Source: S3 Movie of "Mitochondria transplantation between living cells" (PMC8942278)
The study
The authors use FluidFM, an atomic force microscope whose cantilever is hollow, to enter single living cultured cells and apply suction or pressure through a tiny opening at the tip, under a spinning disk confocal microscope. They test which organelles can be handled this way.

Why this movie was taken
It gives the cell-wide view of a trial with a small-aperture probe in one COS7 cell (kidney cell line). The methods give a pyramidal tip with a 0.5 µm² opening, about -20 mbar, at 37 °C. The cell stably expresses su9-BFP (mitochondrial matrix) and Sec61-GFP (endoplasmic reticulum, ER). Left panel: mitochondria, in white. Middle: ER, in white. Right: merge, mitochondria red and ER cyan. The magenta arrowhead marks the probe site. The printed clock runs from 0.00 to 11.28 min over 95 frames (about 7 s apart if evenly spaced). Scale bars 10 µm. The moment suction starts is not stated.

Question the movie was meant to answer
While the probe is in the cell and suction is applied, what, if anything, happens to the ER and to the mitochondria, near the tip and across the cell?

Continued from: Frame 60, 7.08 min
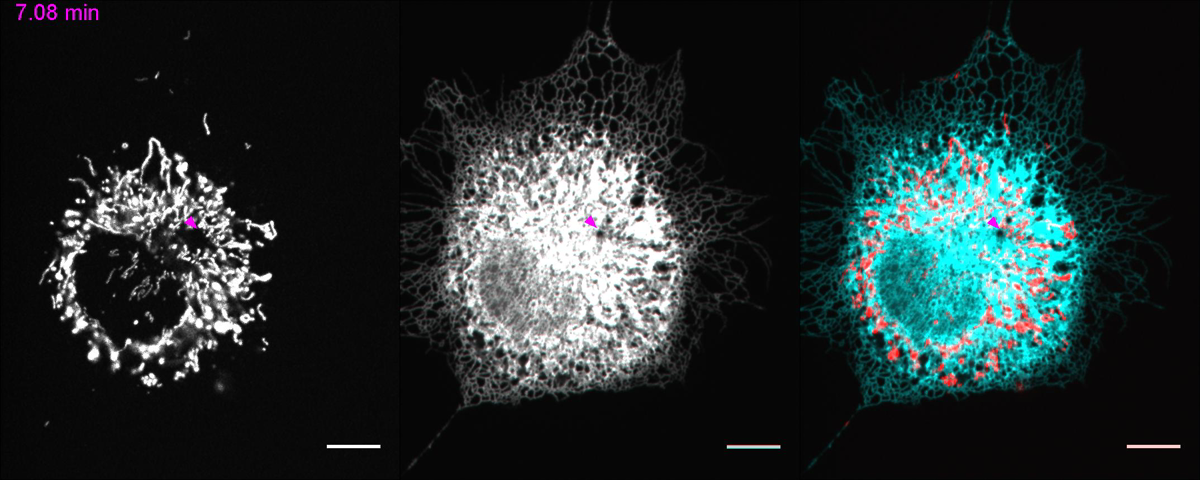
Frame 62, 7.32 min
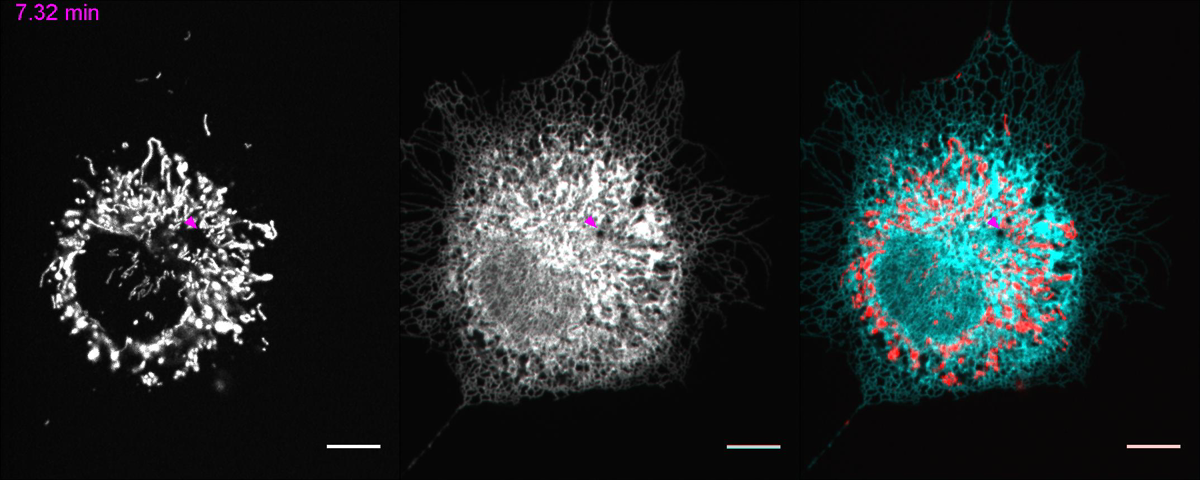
The ER keeps its radial arrangement and its small defect at the probe, and neither visibly progresses over these 14 s. The Sec61-GFP-poor point stays at the tip. On the side away from the nucleus, the spoke-like strands and slots keep their positions as the signal steps down cell-wide between 7.20 and 7.32 min, again probably through illumination or display. Strands that hold still and do not aim at the tip suit a layout organised along microtubules better than one under active pull, though suction balanced by resupply could also leave them in place.

The lower signal tests the idea of gathered membrane and weakens it: the brightest ER lies nearer the nucleus, while the mesh bordering the tip is only intermediate, so membrane is not visibly piling up against the opening. That bright zone may simply be thick perinuclear ER.

The peripheral web remains connected. Mitochondria hold their slender, partly radial forms on the tip's side and beads elsewhere, and none visibly moves into the tip.

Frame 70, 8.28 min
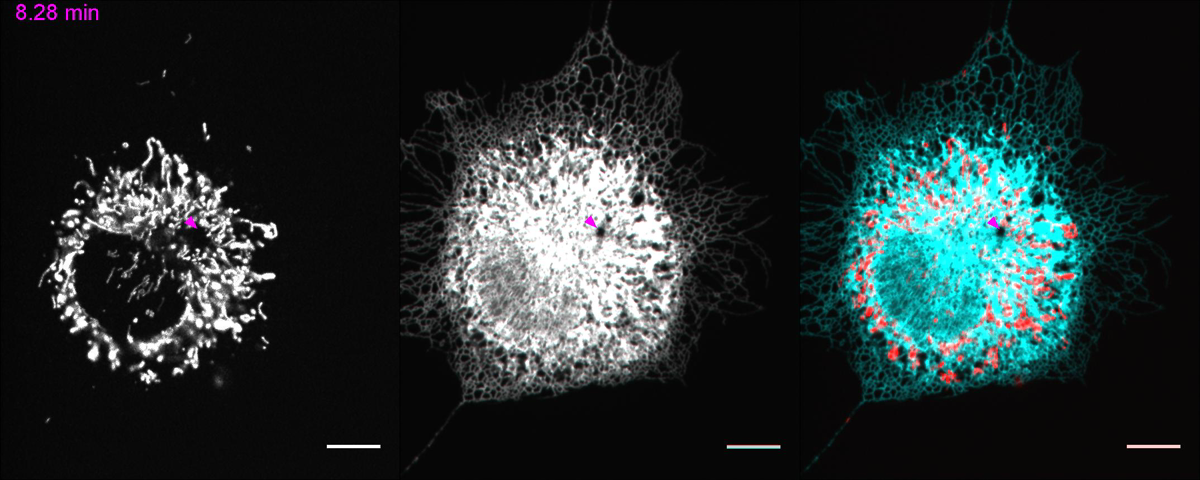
The ER is opening at the probe, while the wider membrane network stays connected. The Sec61-GFP-poor point becomes darker and rounder from about 7.8 to 7.9 min and stays so through 8.28 min, widening from about 1.4 to 1.9 µm. It deepens before the last cell-wide jump in Sec61-GFP, so that jump, again probably illumination or display, does not explain it. Slow loss of membrane into the tip would fit, but so would a slightly deeper or shifted pyramid.

The spoke-like strands and slots beyond the tip keep their general layout, and no inward movement of ER around the tip accompanies the opening. Near-saturation at 8.28 min could hide gathered or thinned ER. The peripheral polygons remain connected, while the margin beyond the nucleus keeps drawing inward, by about half a micrometre.

Mitochondria largely keep their mixed forms, and none is visibly drawn into the tip. An isolated peripheral rod bends at one end and looks shorter or split by 8.28 min; division, pearling or tilting out of focus could explain that, and its distance from the probe argues against direct pulling.

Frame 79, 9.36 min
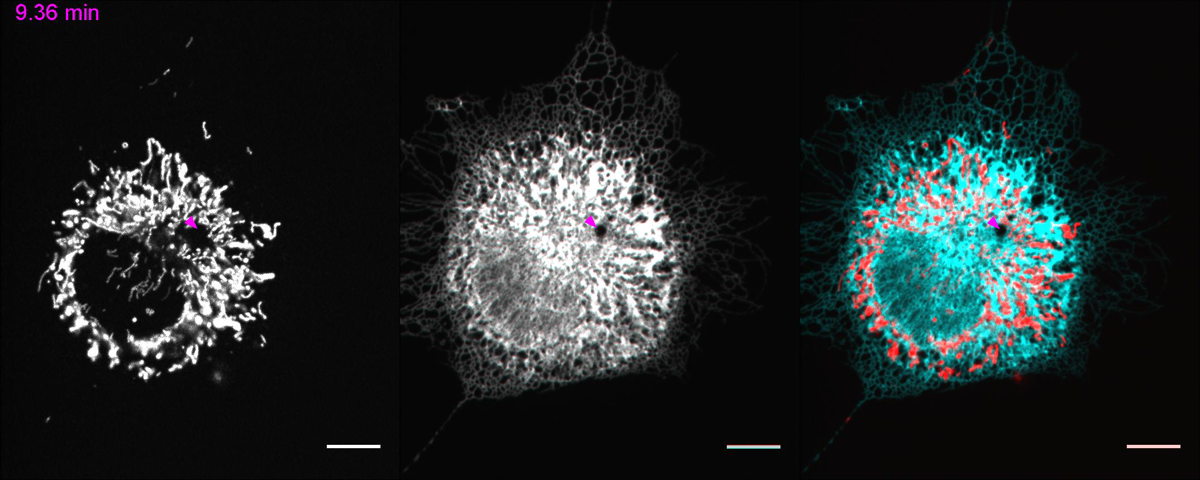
The ER opening at the probe slowly enlarges while mitochondria regain length. The Sec61-GFP-poor hole stays dark and round throughout and widens from about 1.9 to 2.2 µm by 9.36 min, through cell-wide signal steps down, up and down again that probably reflect illumination or display. The lower signal at 9.36 min shows the surrounding mesh grading from dim beside the hole to brighter farther out, with no bright rim of gathered membrane. Slow aspiration with partial resupply could produce this, but so could a pyramid seated a little deeper, pushing ER out of focus. The surrounding ER does not move inward, so tension remains unproven. The su9-BFP signal within 2 µm of the tip also falls as the hole widens, without any mitochondrion being seen to enter, which suits organelles being excluded from that spot.

Many mitochondria, including threads over the nucleus and outliers far from the tip, look slimmer and longer by 9.36 min. The isolated peripheral rod is again a continuous wavy thread, making permanent division there less likely than reversible pearling or focal tilt. This supports recovery from the earlier rounding rather than pulling. The peripheral ER web stays connected, although the margin beyond the nucleus retracts by about another half micrometre.

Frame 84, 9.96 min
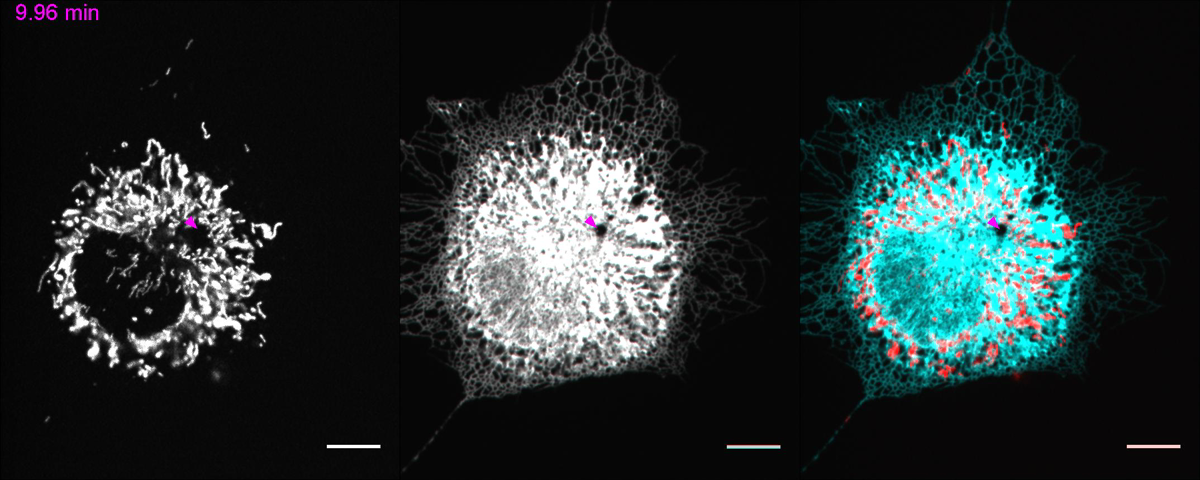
The ER holds a stable opening at the probe, so the enlargement seen up to 9.36 min has paused. The Sec61-GFP-poor hole stays round, dark and close to 2 µm across for these 36 s. A faint, dim collar extends from it, mainly on the side away from the arrowhead, and shows best around 9.6–9.84 min before the brighter ER at 9.96 min partly masks it. A seated pyramid would hold such a fixed hole, as would suction matched by membrane moving back in. The radial strands and slots keep their positions, and no membrane visibly streams inward or gathers at the rim.

The final Sec61-GFP rise spans dense ER and periphery with the layout unchanged, so it again probably reflects illumination or display. The peripheral polygons stay connected.

Mitochondria keep their mixture of slender threads and beads. The threads over the nucleus and the wavy peripheral outlier persist, so the regained length is holding without clearly advancing, and none is visibly drawn into the tip.

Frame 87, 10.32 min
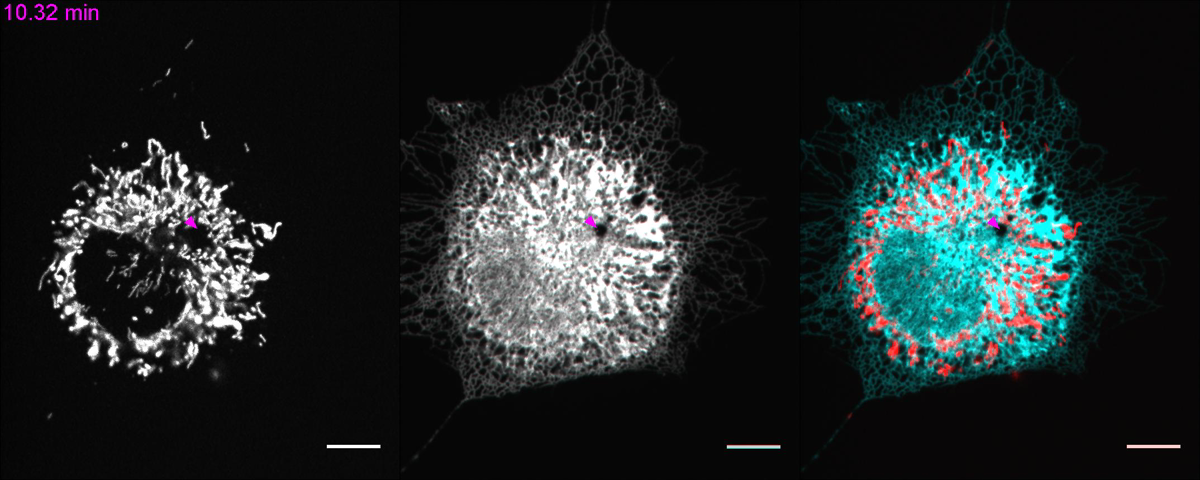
The ER keeps its opening at the probe, and the membrane bordering it still looks partly depleted. The Sec61-GFP-poor hole stays dark, round and about 2 µm across for these 22 s. When the signal drops cell-wide at 10.08 and again at 10.32 min, probably through illumination or display, a dim collar reappears. It reaches toward the near flank as a faint band and a little toward the nucleus. The brightest ER lies farther out, with no bright rim at the hole, so membrane is not visibly accumulating there. Slow suction matched by resupply would give this gradient, but so would a seated pyramid pushing nearby ER out of focus, and the radial strands show no inward movement to decide between them.

The peripheral polygons stay connected. Mitochondria keep their mixed threads and beads, including the slender threads over the nucleus. None visibly stretches toward or enters the tip, so the effect remains local and largely confined to the ER.

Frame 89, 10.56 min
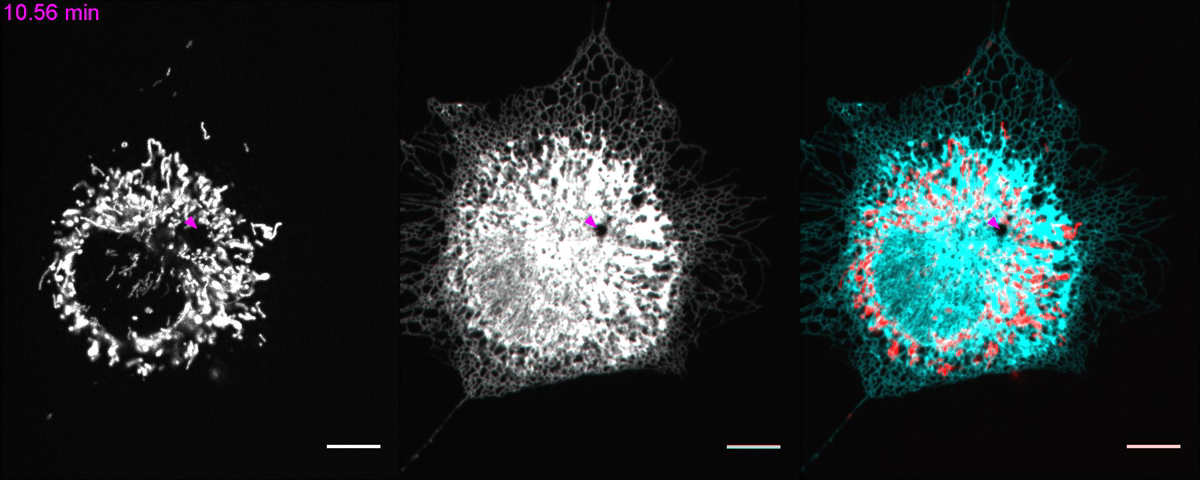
The ER keeps its local opening at the probe without further loss or repair over these 14 s. The hole stays round and about 2 µm across, and it remains dark as Sec61-GFP rises in two steps around it, so little ER membrane lies there in the focal plane. The dim collar is largely hidden as the dense ER nears saturation, which should not be read as membrane refilling it. The rise spans the dense ER, nuclear region and periphery with the layout unchanged, again probably illumination or display.

Radial strands and slots on the flank side hold position, so there is still no visible inflow to favour suction balanced by resupply over a seated pyramid. A gap of similar size near the edge of the dense ER, well away from the tip, is equally stable, a reminder that a steady hole alone does not prove aspiration.

Mitochondria keep their threads and beads in nearly the same places, and none visibly enters the tip.

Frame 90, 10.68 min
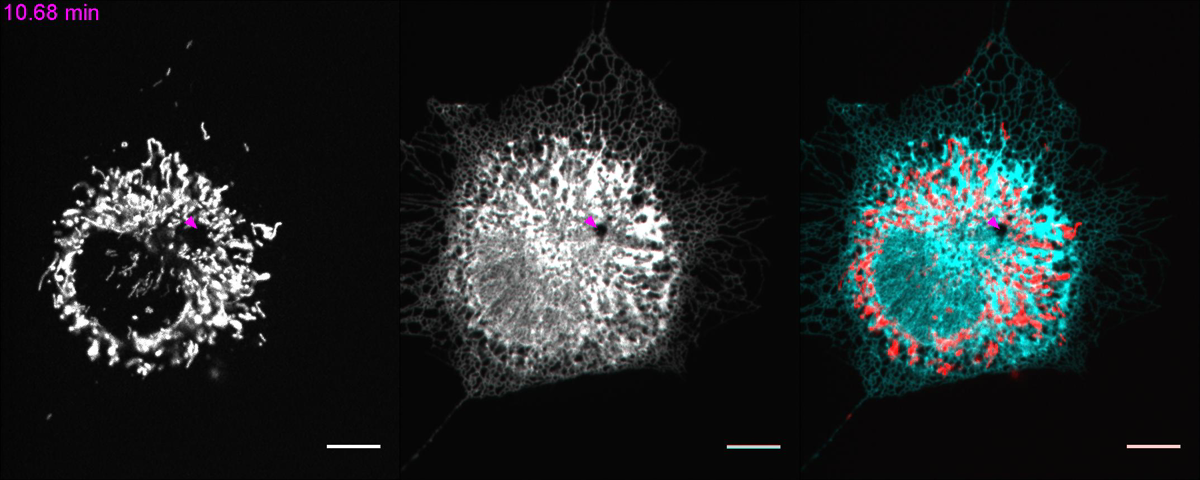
The cell does not visibly change its organisation over these 7 s. The ER keeps its opening of about 2 µm at the probe, with no sign of repair or further loss. As Sec61-GFP falls over dense ER, nuclear region and periphery together, again probably through illumination or display, the dim collar reappears beside the hole and as a band toward the near flank. This confirms that its disappearance at 10.56 min was near-saturation, not membrane refilling.

The ER bordering the tip on its nuclear side is a fine mesh of intermediate brightness, still continuous with the rest of the network. It forms no bright rim and sends no new strands into the hole. Any aspiration must therefore be slow or balanced by resupply, and a seated pyramid holding ER aside fits equally well.

The peripheral polygons stay connected. Mitochondria keep their threads and beads in the same places, so they show no response to whatever is maintaining the ER opening.

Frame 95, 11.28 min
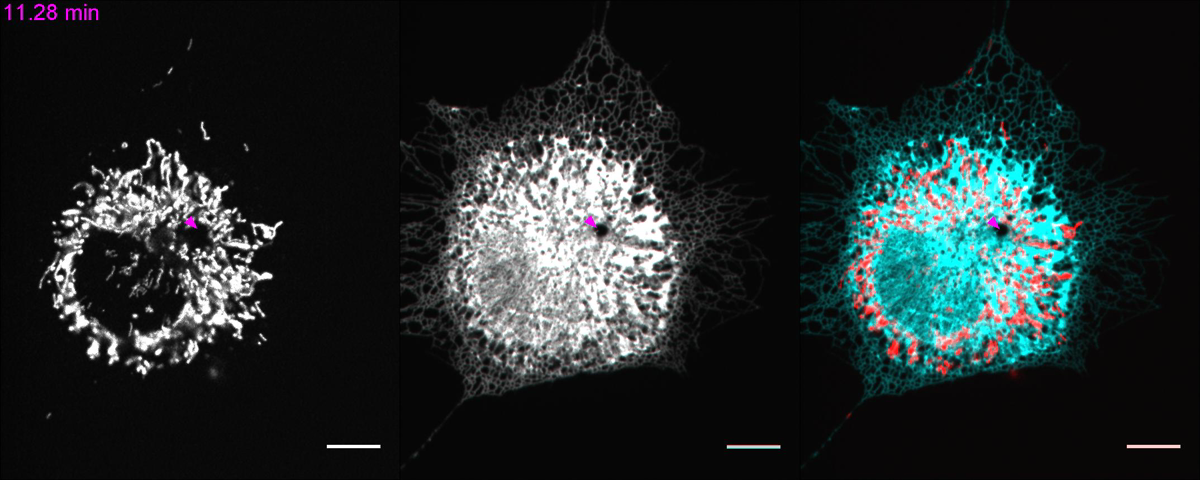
The ER keeps its opening at the probe to the end of the movie, with one small further step outward. The Sec61-GFP-poor hole goes from about 2.4 to 2.6 µm between 10.80 and 10.92 min, its bordering ER dims, and the change largely holds to 11.28 min. The dim band from it toward the near flank shows best at 10.92–11.04 min, then is partly masked as the signal rises cell-wide, probably through illumination or display. ER tubules can regrow and fuse within seconds to minutes, so a hole this persistent implies something still holds membrane out: a seated pyramid, or suction balanced by resupply. A sudden small widening would fit a slight deepening of the tip. With no visible inflow or bright rim, these remain unresolved.

The peripheral polygons stay connected, so the network absorbs the local disturbance, but the margin beyond the nucleus has drawn in about 3.4 µm since the start. Mitochondria keep their threads and beads in nearly the same places, and none visibly enters the tip. Across the movie, then, the ER deficit at the probe stays within a few micrometres, while mitochondrial rounding, loss of smooth ER and contraction occur far from it, more like responses to a spreading signal than to a pull.

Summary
This COS7 cell keeps its ER as one membrane network: dense around the nucleus, tubular at the periphery. Its mitochondria are separate bodies lying among it. Near the probe, the ER opened twice at the same spot. A hole about 2 µm across appeared by 0.24 min, as ER and mitochondria around it shifted outward by about 0.2 µm, probably because the tip entered or indented the cell. It had largely filled by 1.92 min. A second Sec61-GFP-poor spot formed from about 3 min, reached 1.7 µm by 4.3 min, partly refilled around 5.8–6.0 min, became dark and round by 7.9 min, and widened slowly to about 2.5 µm by 11.28 min. The peripheral web remained connected.

Mitochondria changed across the cell. Many shortened and rounded between about 1.7 and 2.6 min, held that form around 3–4 min, partly regained length by 5.16 min, and looked longer still by 9.36 min. Over the same early minutes smooth ER sheets broke up into mesh, and from about 3 min the margin beyond the nucleus drew in, by about 3.4 µm in total. Repeated cell-wide Sec61-GFP steps, and a single 1.75-fold su9-BFP jump at 0.72 min, probably reflect illumination or display. The nuclear outline also becomes less distinct late, so focal drift or thickening of the cell may contribute to apparent shape changes.

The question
The movie answers this partly. Near the tip, the ER develops a lasting local deficit (compare 3.72, 5.76, 9.36 and 11.28 min), with a dim collar but no clear inward stream, tear or collapse of the wider network; after entry, surrounding ER moved toward the tip by no more than about 0.1 µm in any interval. Slow aspiration balanced by resupply and a seated pyramid excluding ER both fit. The study's close-up movie of this same cell is titled ER extraction, so the authors read the deficit as removed ER, but no membrane is seen inside the probe here. Mitochondria are not seen to be captured, stretched into the tip or split by pulling there; their rounding is cell-wide and partly reversible. Because suction onset is unstated, the movie cannot show that suction caused either response or that ER was extracted.

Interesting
1. Mitochondria round and then lengthen, even far from the tip. This could be calcium-triggered pearling after membrane damage: in a U2OS cell of the same study, membrane disruption by a probe sent mitochondrial calcium up first at the tip and beaded the mitochondria within about a minute, and pearling after calcium loading is often reversible [PMC13627768]. The shape change is fairly secure, its cause is not, and light stress or focus could contribute. Test with a calcium reporter, an outer-membrane marker, calcium-free medium, and unprobed or zero-pressure controls.

2. Smooth, sheet-like ER spreads toward the far apex until 1.44 min, then breaks up just as mitochondria start to round; on the flank beyond the probe it falls from about 32 µm² at 1.44 min to 8 µm² by 4.7 min. Sheets may be converting to tubules or fenestrating, perhaps through calcium or tension. Confidence is moderate, because the loss is progressive and persistent, although focus may also shift. Test with z-stacks, super-resolution imaging and a reticulon marker.

3. Dense ER looks more radial by 7–11 min, while the margin beyond the nucleus becomes straighter and draws inward. Most spokes centre nearer the nucleus than the tip, although ER within a few micrometres of the tip also becomes radial around it after about 10 min. Cell contraction or microtubule reorganisation could link these. Confidence is high for the margin and low for the link. Test with microtubule and plasma-membrane markers, nocodazole or a ROCK inhibitor, and probe-only controls.

